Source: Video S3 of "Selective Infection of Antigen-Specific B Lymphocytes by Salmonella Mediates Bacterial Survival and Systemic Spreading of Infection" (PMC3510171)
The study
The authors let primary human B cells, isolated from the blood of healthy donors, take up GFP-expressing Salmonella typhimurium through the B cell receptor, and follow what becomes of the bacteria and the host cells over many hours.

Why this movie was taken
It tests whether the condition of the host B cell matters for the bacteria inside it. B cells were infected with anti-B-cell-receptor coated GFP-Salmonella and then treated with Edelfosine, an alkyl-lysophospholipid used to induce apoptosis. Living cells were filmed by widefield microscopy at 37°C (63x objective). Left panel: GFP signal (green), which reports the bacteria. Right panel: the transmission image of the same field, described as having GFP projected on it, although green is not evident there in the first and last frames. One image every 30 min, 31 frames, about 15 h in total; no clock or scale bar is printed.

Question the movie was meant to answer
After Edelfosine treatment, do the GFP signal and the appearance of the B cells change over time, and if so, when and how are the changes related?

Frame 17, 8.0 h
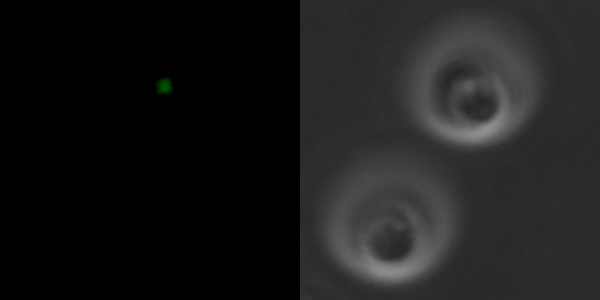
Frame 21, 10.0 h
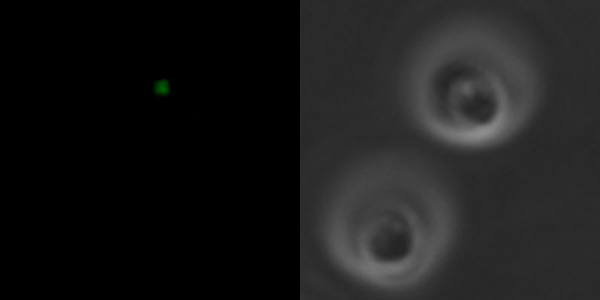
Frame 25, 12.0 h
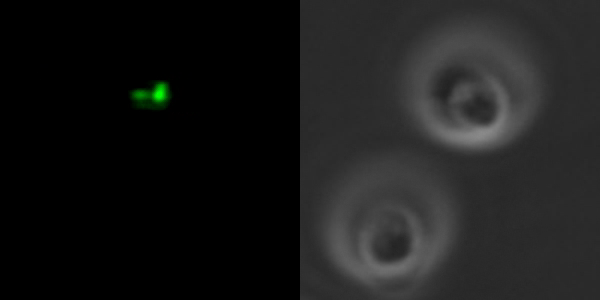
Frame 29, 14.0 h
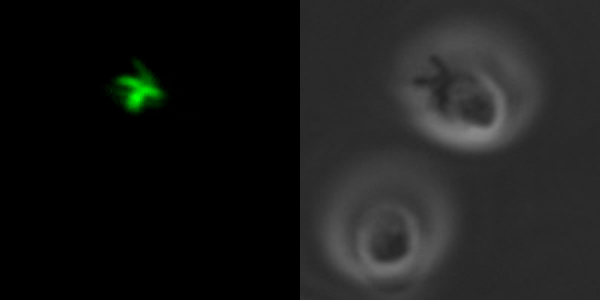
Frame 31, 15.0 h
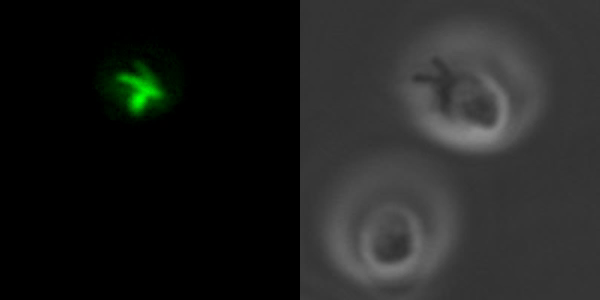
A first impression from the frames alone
Abrupt end of a long standstill, with GFP rising faster than division alone allows. Frames: the GFP focus stays compact and nearly constant from about 4 h to 11.0 h, elongates and gains a weak second focus at 11.5 h, and is several times brighter by 12.0 h. The individual bodies are brighter as well as more numerous. Knowledge: Salmonella cannot divide fast enough to give a roughly fourfold rise in 30 min. Inference: division is joined by a jump in GFP per bacterium, or by bacteria turning into focus. A sharp switch after hours of stasis suggests a threshold event such as vacuole failure, access to nutrients or loss of an inhibitor, rather than gradual loss of host control.

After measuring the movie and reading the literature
Delayed, sudden Salmonella regrowth in one drugged B cell
In the one infected, drug-treated B cell filmed, a Salmonella focus stayed almost unchanged for about seven hours and then grew abruptly, but the apparent fourfold jump in half an hour is inflated by dim light cut from the picture and does not show growth faster than division allows.

This is one event in one cell. A Salmonella focus sits on the upper of two Edelfosine-treated human B cells; the lower shows no GFP. The focus doubles between 3 and 4 h, a step the reader missed, then gains only a third until 11.0 h. At 11.5 h it elongates and a second body appears, and by 12.0 h the displayed sum is 3.7 times higher again. No other 30-min step exceeds 1.7-fold. The long standstill and abrupt end are therefore really in the movie.

The claim that GFP outruns division is not secure, and the test it needs, z-stacks or raw images with a second fluorophore, cannot be run. The background is exactly zero, and the spots carry the signature of removed dim light: a fit with a cut-off wins in 8 of 8 frames. The same fit prefers no cut-off in 5 of 5 spots of S1, and detects an imposed cut in 4 of 5. Such a cut hides faint bacteria and exaggerates rises. Over the hour from 11.0 to 12.0 h the rise is 6.2-fold uncorrected, a 23-min doubling, near the known limit; with assumed offsets it is 2.9-4.2-fold, within ordinary fast growth. Against this reading, the last half-hour stays near threefold, and both bodies are about twice as bright even with offsets. A real rise per bacterium, or overlapping, tilted or refocused rods, could fill the gap. Transmission sharpness is steady, so a stage refocus is unlikely.

The untreated primary B cell (S2) never steps by more than 1.22-fold, and the jump is absent from 4 of 4 other movies. In S6, growth also starts suddenly after a flat spell, in a fibroblast, at up to about 1.6-fold per frame in a saturated display. Sudden onset is thus not peculiar to this drug.

The paper already reports regrowth after induced apoptosis, but puts it at 2 h. Its Fig 2D counts one bacterium at 6 h, and the movie places sustained growth near 11.5 h. The cell was nearly still by about 7 h; when it died is not shown. This timing mismatch is the useful remainder. The nearest independent work, on M. tuberculosis growing in dead macrophages, makes release by host death a known kind of event. Vacuole failure, nutrient access and loss of an inhibitor remain untested.

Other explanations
1. Real rise in GFP per bacterium on reactivation, with division (about 15%). For: both bodies brighten 1.7-2.3x after offsets 20-60; some free bacteria in S1 are brighter than the intracellular ones. Against: single plane, overlap and tilt could do it; no second fluorophore.
2. Mainly focus or tilt (about 10%). For: round spot in the plateau, dim layer beneath the bright bodies at 12.0 h. Against: transmission sharpness flat; GFP rises another 2.3x by 13.5 h.
3. Bacteria arriving from the medium (under 5%). For: weakly green drifting particle at 2.0 h (also in Fig 2D). Against: none seen near the cell at 10-12 h; does not explain continued growth.
4. Exposure or display change between 11.5 and 12.0 h (under 5%). For: peaks near 255 from then on. Against: shape and area grow too. No intensity standard in view, so not excluded.
5. Vacuole failure, nutrient access or lost inhibitor as the trigger: a cause, compatible with the best explanation or rival 1; untested here.

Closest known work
PMC3510171 (source, opened): the same event; growth after induced apoptosis is its conclusion. Missing: time course and late onset.
PMC5319838 (nearest independent, opened in passages): M. tuberculosis is controlled in live human macrophages (doubling >100 h) and grows in dead ones (21.2 h), by time-lapse. Same: release on host death, clumped growth on the corpse. Differs: bacterium, host, no drug, no hours-long delay or GFP jump in passages read.
PMC3374820 (opened, passages): a minority of HeLa cells carry hyper-replicating cytosolic Salmonella. Differs: live epithelial cells.
PMC11057982 (opened, passages): Salmonella injected into cytosol; glucose-6-phosphate-driven GFP is induced there, doubling 80-90 min at room temperature. Differs: inducible reporter.
PMC12130668 (opened, passages): non-replicating persistent Salmonella in mouse B cells. Differs: no release by host death filmed.
Left as new: only the timing in one cell, many hours after treatment.

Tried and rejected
Right-panel GFP as a second measurement: green minus red is 0, none there. Transmission darkening as independent biomass: too noisy (3.8, 1.5, 8.5 grey levels at 11.5, 12.0, 12.5 h; lower-cell spread 4-5), and shows no clear gain at 12.0 h, so it does not corroborate the jump. Free fit of the cut-off: unconstrained (32-256), so fixed offsets were used. In the control, one imposed-cut spot of five still preferred no offset, so the test is not perfect. Gamma 1.5-2.5 would lower the last step only to 3.1-2.7x. First script failed on formatting. A search for Edelfosine with B cells and Salmonella gave no closer paper.

